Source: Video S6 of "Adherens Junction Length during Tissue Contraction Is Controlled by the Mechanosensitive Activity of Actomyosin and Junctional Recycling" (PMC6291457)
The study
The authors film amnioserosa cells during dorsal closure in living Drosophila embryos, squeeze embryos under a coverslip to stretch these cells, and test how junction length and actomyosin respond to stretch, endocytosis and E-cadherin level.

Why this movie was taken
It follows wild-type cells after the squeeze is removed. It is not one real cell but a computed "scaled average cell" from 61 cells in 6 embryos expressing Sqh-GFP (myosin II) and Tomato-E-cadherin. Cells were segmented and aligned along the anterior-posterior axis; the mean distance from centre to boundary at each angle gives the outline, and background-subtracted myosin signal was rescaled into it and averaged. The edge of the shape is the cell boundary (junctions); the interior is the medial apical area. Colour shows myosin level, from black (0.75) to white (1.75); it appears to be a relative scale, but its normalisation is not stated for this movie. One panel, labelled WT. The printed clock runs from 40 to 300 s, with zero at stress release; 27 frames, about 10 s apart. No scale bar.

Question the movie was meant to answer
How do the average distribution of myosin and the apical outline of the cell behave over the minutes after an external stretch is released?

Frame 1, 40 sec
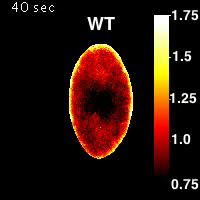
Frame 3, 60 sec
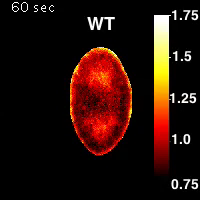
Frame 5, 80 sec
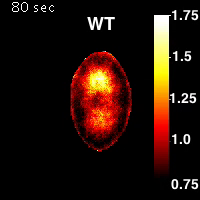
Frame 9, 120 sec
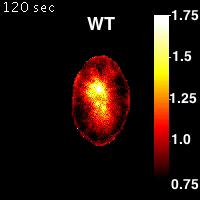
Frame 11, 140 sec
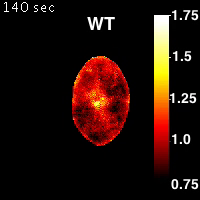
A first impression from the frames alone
Stress release appears to reset the pulse clock: one medial myosin pulse survives averaging over 61 cells from 6 embryos, after a delay. Seen: little medial focus at 40-50 s, patches from 60 s, a peak at about 90-110 s, and loss by about 150-160 s. Known: amnioserosa pulses last minutes and are normally not in phase across the whole tissue, so they should average out. Inference: removing the stretch starts assembly after a roughly fixed latency, like a trigger acting on an excitable or oscillatory Rho/actomyosin system. The latency of about 50 s is too long for elastic recoil alone and suggests a signalling step (Ca2+, Rho activation or loss of tension inhibition). A few bright cells could imitate synchrony, though the notes say nearly all cells in the companion single-cell movie pulse together.

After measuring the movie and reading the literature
Releasing a stretch makes cells pulse together once
When a stretched fly amnioserosa is let go, the cells gather their motor protein myosin at the centre of their surface at nearly the same moment and then lose it; the authors already describe this as a synchronous pulse, and the 'clock reset' reading goes beyond the data.

Not testable here: which signal starts the pulse, and whether each of the six embryos behaves alike. What follows is timing and distribution only.

Amnioserosa cells normally contract in pulses, each driven by myosin gathering in the middle of the apical surface. Neighbours are mostly out of step, so an average over 61 cells should look nearly still. The first reader noticed that after release of a stretch the average cell pulses once.

The pixels confirm it. Medial level rises from 0.87 at 40 s to 1.24 at 100 s, falls to 0.88 by 160 s and stays at 0.80-0.82, against noise of 0.005. The scale is normalised to each cell's mean, so it reports distribution, not amount.

The single-cell release movie, one embryo, removes that doubt. All 15 tracked cells brighten medially, 14 with one clear pulse, peaking at 60-140 s with median half-rise 47 s. Pairwise correlation is 0.58, against 0.01 before stretch. The pulse survives removal of the five brightest cells. Whole-cell signal in the five fully visible cells rises 41% and returns, so I infer recruitment as well as flow from the junctions, unless focus shifted.

The interpretation holds only in part. Stretch had already stopped the pulses, so a common start from arrest is enough for a shared first pulse. Alignment in the next round is weak and absent after 760 s. Fifty seconds is not an onset: raw signal is rising by 20-40 s, cell area falls from time zero, and release was by hand. Nothing separates a calcium or Rho step from assembly time.

The source paper already says it: an 'initial synchronous pulse of all previously stretched cells', then asynchronous pulsing, with the time course in the Fig 2E kymograph. I found no other paper with release-triggered synchrony in this tissue, though the search covers only open titles and abstracts.

One thing is left. In this embryo 13 of 14 cells have no peak of mean medial signal at 200-400 s, and the wait for the next pulse has a median of 500 s against 170 s before stretch, while junctional myosin rebuilds. Junctions are slack at this time in the paper's own measurements, a state its model links to medial pulsing. Against it, a looser criterion finds small foci in 4 of 14 cells, and Fig S4C shows three cells resuming within minutes. Per-cell traces from the six embryos would decide.

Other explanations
1. Fixed signalling latency of about 50 s (Ca2+ or Rho), as the reader proposes: cannot tell, about 25% as a distinct step. For: median half-rise 47 s, tight in the full cells. Against: 50 s is not an onset. Raw centre signal in full cells is 21.1, 22.5, 31.1, 44.7 at 0, 20, 40, 60 s, so it rises by 20-40 s. The coverslip is moved by hand, so time zero is soft, and mean cell area falls from time 0, faster after 1 min (Fig S4A). Ordinary network assembly could take this long.
2. A few bright cells mimicking synchrony: about 3% within the embryo seen (14 of 15 cells pulse clearly; survives removing the 5 brightest). One embryo dominating the average: not testable, unlikely.
3. Geometry or normalisation artefact: about 5% as sole cause. The pulse is present in unnormalised single cells, and medial signal falls while area stays at its minimum.
4. Focus shift on release: may add to the 20-60 s rise, about 5% as sole cause; it does not explain condensation to a central focus and loss by 200 s.
5. Redistribution only, the paper's 'flow': partly. Edge loss and mid-radius gain coincide, but the whole-cell rise argues for recruitment too.

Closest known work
PMC6291457 (source paper, opened): the same observation, in words and plotted. Left over: the timing per cell and the pause after the pulse.
PMC4656187 (opened by keyword passages): amnioserosa medial myosin pulses of 1.5-6 min and transient in-phase 'ribbons' in unperturbed tissue; no stretch release.
PMC3997421 (opened by keyword passages): amnioserosa mechanics with altered actomyosin and laser cuts; no release-triggered synchronous pulse in the passages.
PMC12395394 (opened by keyword passages): vertex model where stretch activates contractility, with refractory junctions and quiescent, pulse and wave states; theory, and the trigger is stretch rather than release.
PMC9000090 (search abstract only): excitable RhoA-actomyosin cortex model; no tissue stretch.

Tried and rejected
Few-bright-cells explanation: rejected for the one embryo available. Lasting phase lock: the trace after 240 s gave p 0.002 with 12 cells, p 0.05 with 15 detrended cells, p 0.08 after 400 s, and null in the window after 760 s and at 600-840 s; windows overlap and are not corrected for multiple tests, so weak at best. The r of 0.99 at the end of mmc4 came from few cells and included title cards, and was discarded. Areas of frame-edge cells in mmc5 are unreliable in the first frames, so area was not used. Second-peak times in a check were searched only in 440-780 s and are replaced by the unrestricted search in a check. mmc8 was tried as a Rab5DN release control but shows stretch on, not release; it shows no synchrony at stretch onset (16 cells, r -0.05, p 0.99).

